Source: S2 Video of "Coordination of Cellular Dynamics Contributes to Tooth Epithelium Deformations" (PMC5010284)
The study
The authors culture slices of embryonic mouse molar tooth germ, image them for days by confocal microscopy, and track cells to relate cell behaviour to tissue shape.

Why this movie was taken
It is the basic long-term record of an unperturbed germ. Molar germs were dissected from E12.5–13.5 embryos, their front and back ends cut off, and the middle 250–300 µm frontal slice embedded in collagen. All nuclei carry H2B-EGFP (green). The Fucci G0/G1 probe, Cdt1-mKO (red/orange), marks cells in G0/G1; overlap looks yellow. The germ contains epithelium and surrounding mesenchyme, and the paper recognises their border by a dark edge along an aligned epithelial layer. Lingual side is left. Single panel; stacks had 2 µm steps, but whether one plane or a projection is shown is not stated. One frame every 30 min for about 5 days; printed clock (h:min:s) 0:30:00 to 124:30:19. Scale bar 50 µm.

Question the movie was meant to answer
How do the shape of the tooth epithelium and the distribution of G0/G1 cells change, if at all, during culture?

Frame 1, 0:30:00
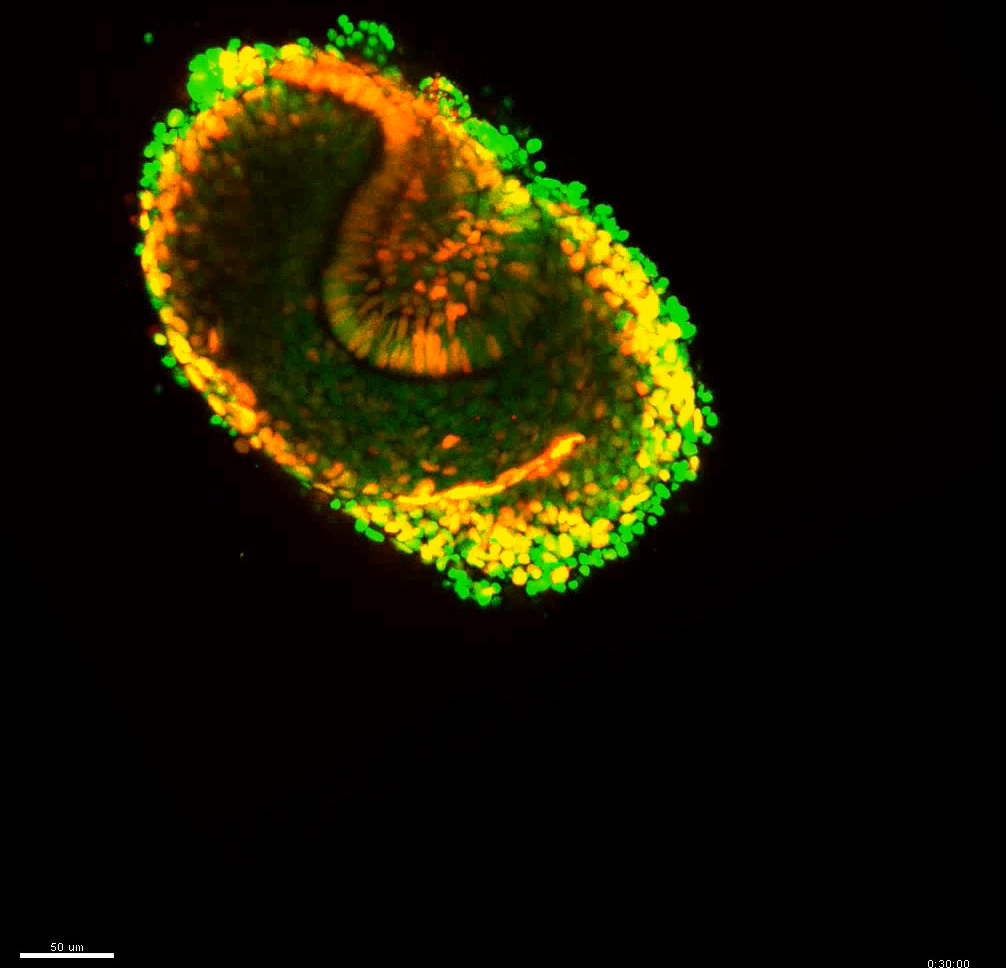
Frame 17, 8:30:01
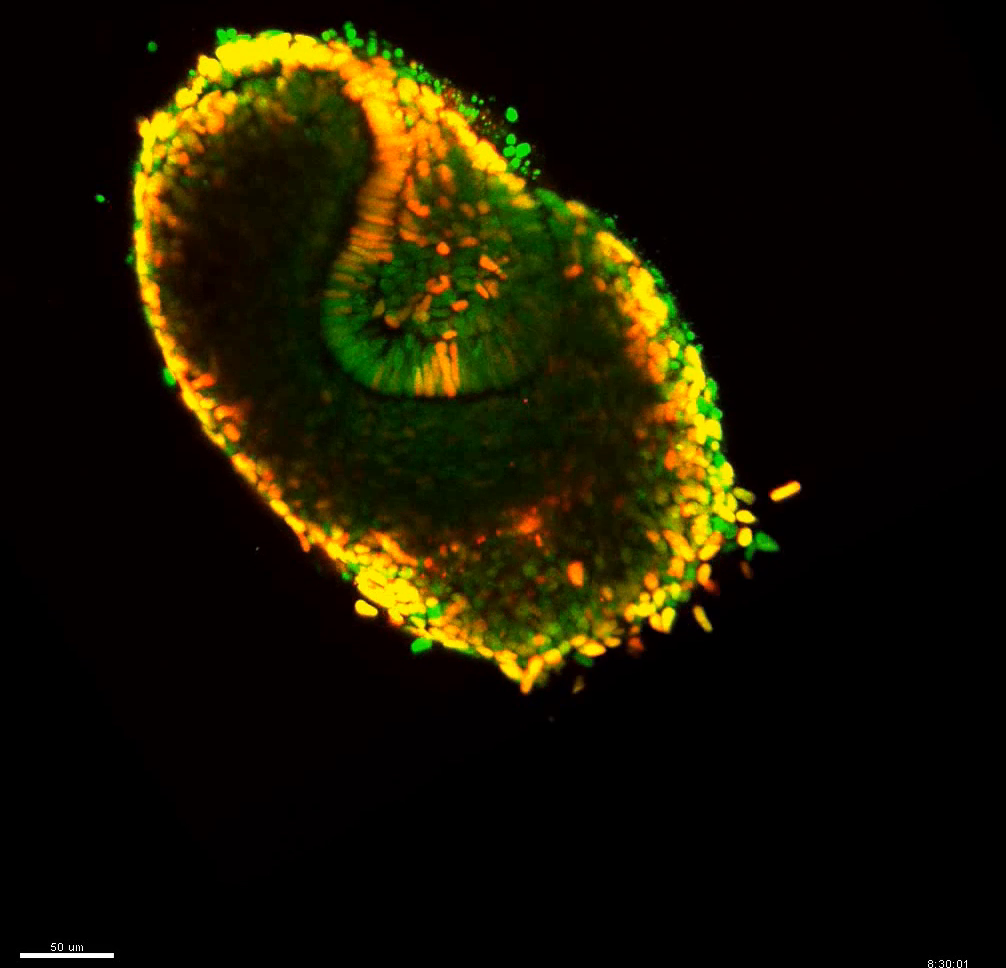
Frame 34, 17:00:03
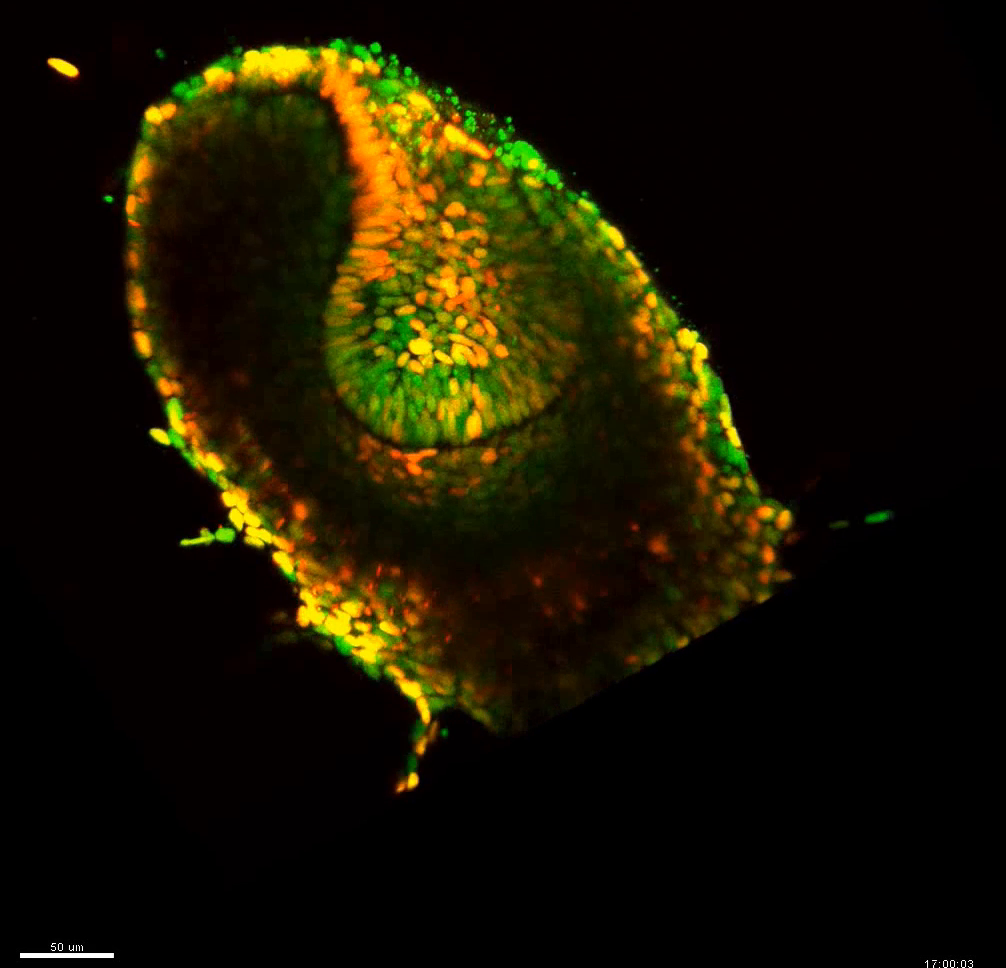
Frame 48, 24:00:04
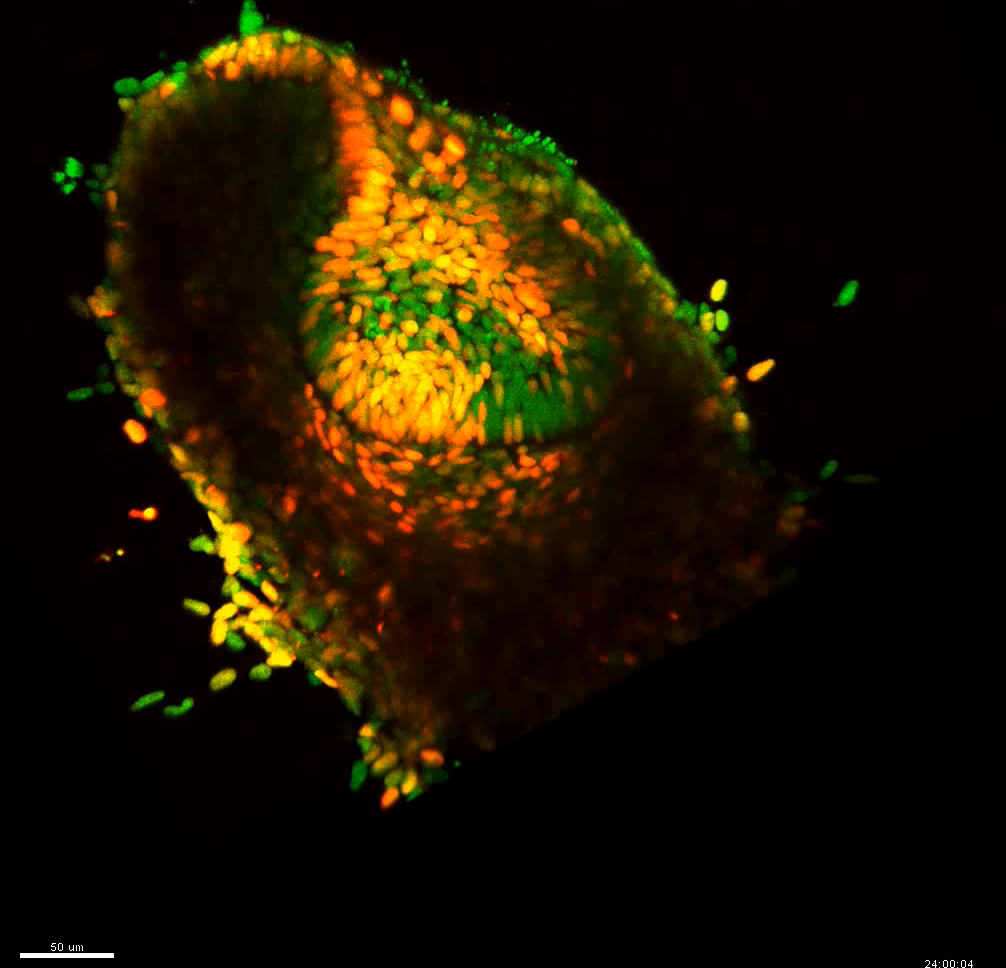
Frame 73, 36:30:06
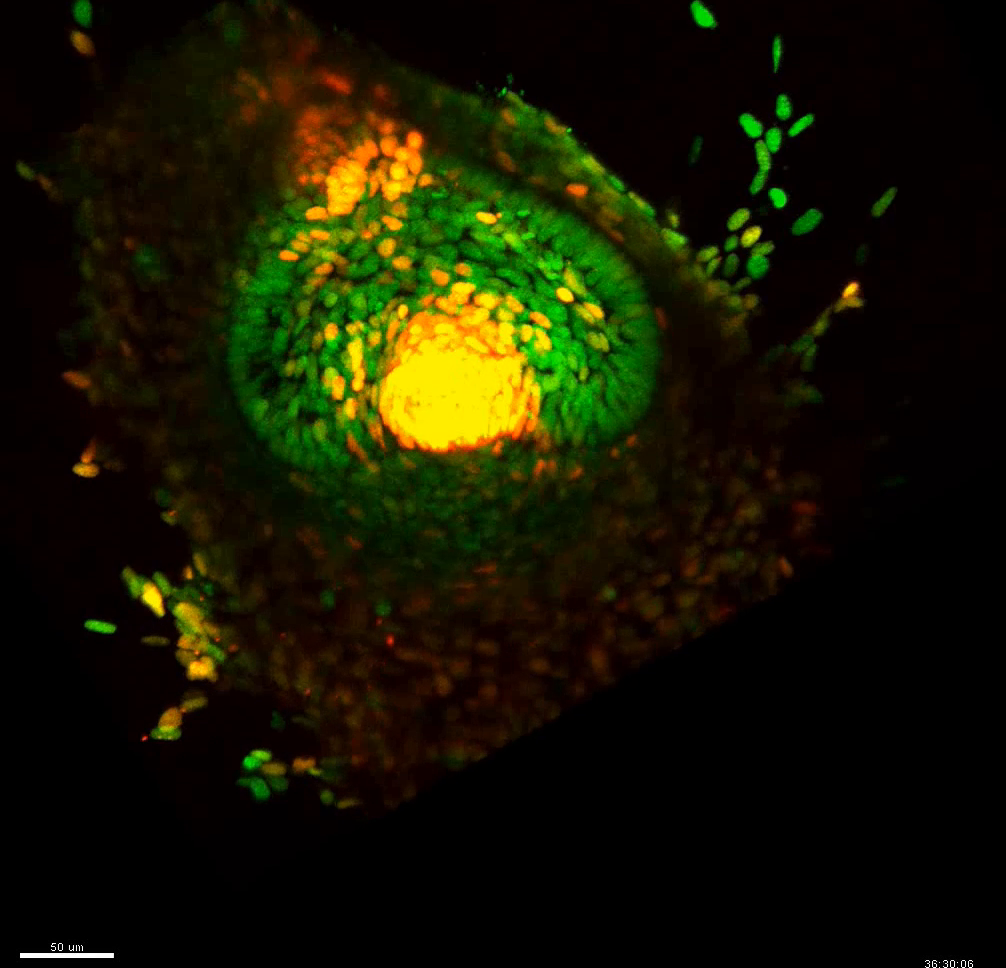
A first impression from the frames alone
Many enamel-knot cells may come from lingual basal cells that had just cycled, rather than from the early mKO-bright tip group. Seen: at frames 15-22 only a few tall tip cells are bright, while the adjacent lingual basal cells are mKO-poor. By frames 29-36 the tip group is no longer distinct and mKO returns across the basal layer. By frames 43-50 a much larger compact group fills the lingual side of the tip, including territory that was mKO-poor. Known: Cdt1-mKO is destroyed as S phase begins and returns in G1. Inference: many knot cells may stop in the G1 that follows a recent division, which would make knot formation a decision taken after a final division. Displacement and out-of-plane movement remain possible because no cells were tracked here.

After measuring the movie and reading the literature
Tooth knot forms mainly beside first resting cells
In one cultured mouse molar germ, about two thirds of the sampled base of the resting cell cluster that shapes the tooth traces back to tissue beside the first resting cells, tissue that had lost its resting mark for hours and then regained it, while the first group supplies the cheek-side third.

The enamel knot is a cluster of non-dividing epithelial cells that directs tooth folding. The first reader suggested that many knot cells come from lingual neighbours that had just cycled, not from the early G1 group at the bud tip.

What could not be tested comes first: there is one germ and apparently one plane, no nucleus was followed through division into the knot, and no other movie shows the event in another germ.

The observation holds. Lingual basal tissue starts mKO-rich, empties for about 13 h, and refills to a ratio of about 1.5 by frame 46; the tip zone never empties. The early bright band persists and slides buccally. Carrying knot points back to frame 15 by block matching, 7 of 10 (from frame 36), 11 of 16 (frame 42) and 10 of 16 (frame 46) land in mKO-low tissue, and 2, 4 and 5 land in the early-high group; all pass a round-trip check. Optical flow agrees, 12 low against 5 high of 20. So the early group is a minority source, about the buccal third, not absent. This narrows the reader's claim, and two details change: the lingual cells were mKO-rich at the start, and tip nuclei stay distinct until frames 36-37.

Loss of Cdt1-mKO beside cells that keep it indicates S entry, and its return normally requires mitosis, so "recently cycled" is a sound inference. A few condensed H2B figures occur in the right tissue. But they spread over frames 11-27 while mKO returns at frames 32-42, and some low points were not clearly mKO-high at frame 1, so a single shared final division is not supported. The return of mKO is also a wider wave: mesenchyme, core and buccal flank brighten, then dim. What sets the knot apart is that it stays bright. Dissection or culture may have set the timing.

The main rival is slow replacement through the plane. Frame correlation falls after frame 36, and two-dimensional round trips cannot exclude it; the result at frame 36 and the other rendering of this germ argue against it.

The paper places knot formation at the epithelial tip at 15-25 h and shows tracking and deformation from 25 h onward, after the switch; it gives no origin. Mogollon et al. showed the primary knot is independent of the earlier initiation knot, and Sprouty work that two Shh domains fuse into it. In the passages read, neither reports the cycling history seen here. Three-dimensional backward tracking in several germs, or an EdU pulse at 4-10 h, would settle it.

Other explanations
1. The knot is an expansion of the early tip group alone: about 8%. For: 5 of 16 points come from it. Against: 10 of 16 do not; the band moves buccally, and mKO rises in place over a wide area at f32-f42.
2. Out-of-plane, always-mKO-high cells replace the lingual cells: about 20%. For: one plane (S2 Fig puts such a view at 49 um), correlation falls after f36; round-trip 2D tracking cannot detect gradual through-plane replacement. Against: 7 of 10 points already hold at f36, before most of the fall; many nuclei brighten gradually together; S3 view agrees.
3. General G1 wave or recovery from dissection and culture sets the timing: likely true in part, compatible. Mesenchyme mKO 28, 155, 61 at f29, f40, f57; core 122, 215, 99; buccal flank rises then falls. Synchrony may not hold in vivo.
4. Bleaching, gain, display or depth: about 3%; adjacent zones move oppositely in the same frames.
5. Low mKO partly reflects newborn G1 nuclei before the probe builds up: possible near f25-f32; does not explain the early fall at f5-f12.

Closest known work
Nearest: PMC8126415 (Mogollon et al. 2021; passages opened). Live Fucci imaging of mouse molar: a new G1/G0 focus appears at the bud tip at E13.0 and condenses by E13.5 as the primary knot; the earlier, superficial mesiolingual initiation knot gives it no cells. Same: the knot is not an outgrowth of an earlier resting centre. Different: another earlier group. Left as new here: within the bud tip, most knot tissue loses and regains the G1 mark and lies lingual to the first tip group, which does contribute the buccal third.
PMC4425875 (opened): R2 and M1 Shh domains fuse into the E14.5 knot. Same: two successive groups. Different: front-to-back, by Shh, no cell-cycle history.
PMC6761786 (opened): cap bending does not need proliferation; passages read do not trace knot origin.
PMC9868551: search result only.
Du et al. 2017: not retrieved; cited in PMC8126415 for primary knot giving the buccal secondary knot. Its incisor knot-origin result is recalled, not checked.

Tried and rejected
Static zones alone: tissue drifts, so kymograph, optical flow and block matching were added. First zone table crashed on empty buccal values before f10 and was rerun. Mitosis counting: rejected, detector picks up many interphase nuclei (20-54 per frame in the later bud) and is gated on low mKO. Loss of the resting mark by the early tip group: optical flow gave 4 of 9 early-high seeds low at f49, but block matching keeps 3 of 5 high, and one of the two lost is an isolated buccal nucleus rather than the tip group; the earlier version of this claim is withdrawn. The earlier wording that the tip group forms only the buccal rim is changed to about a third.

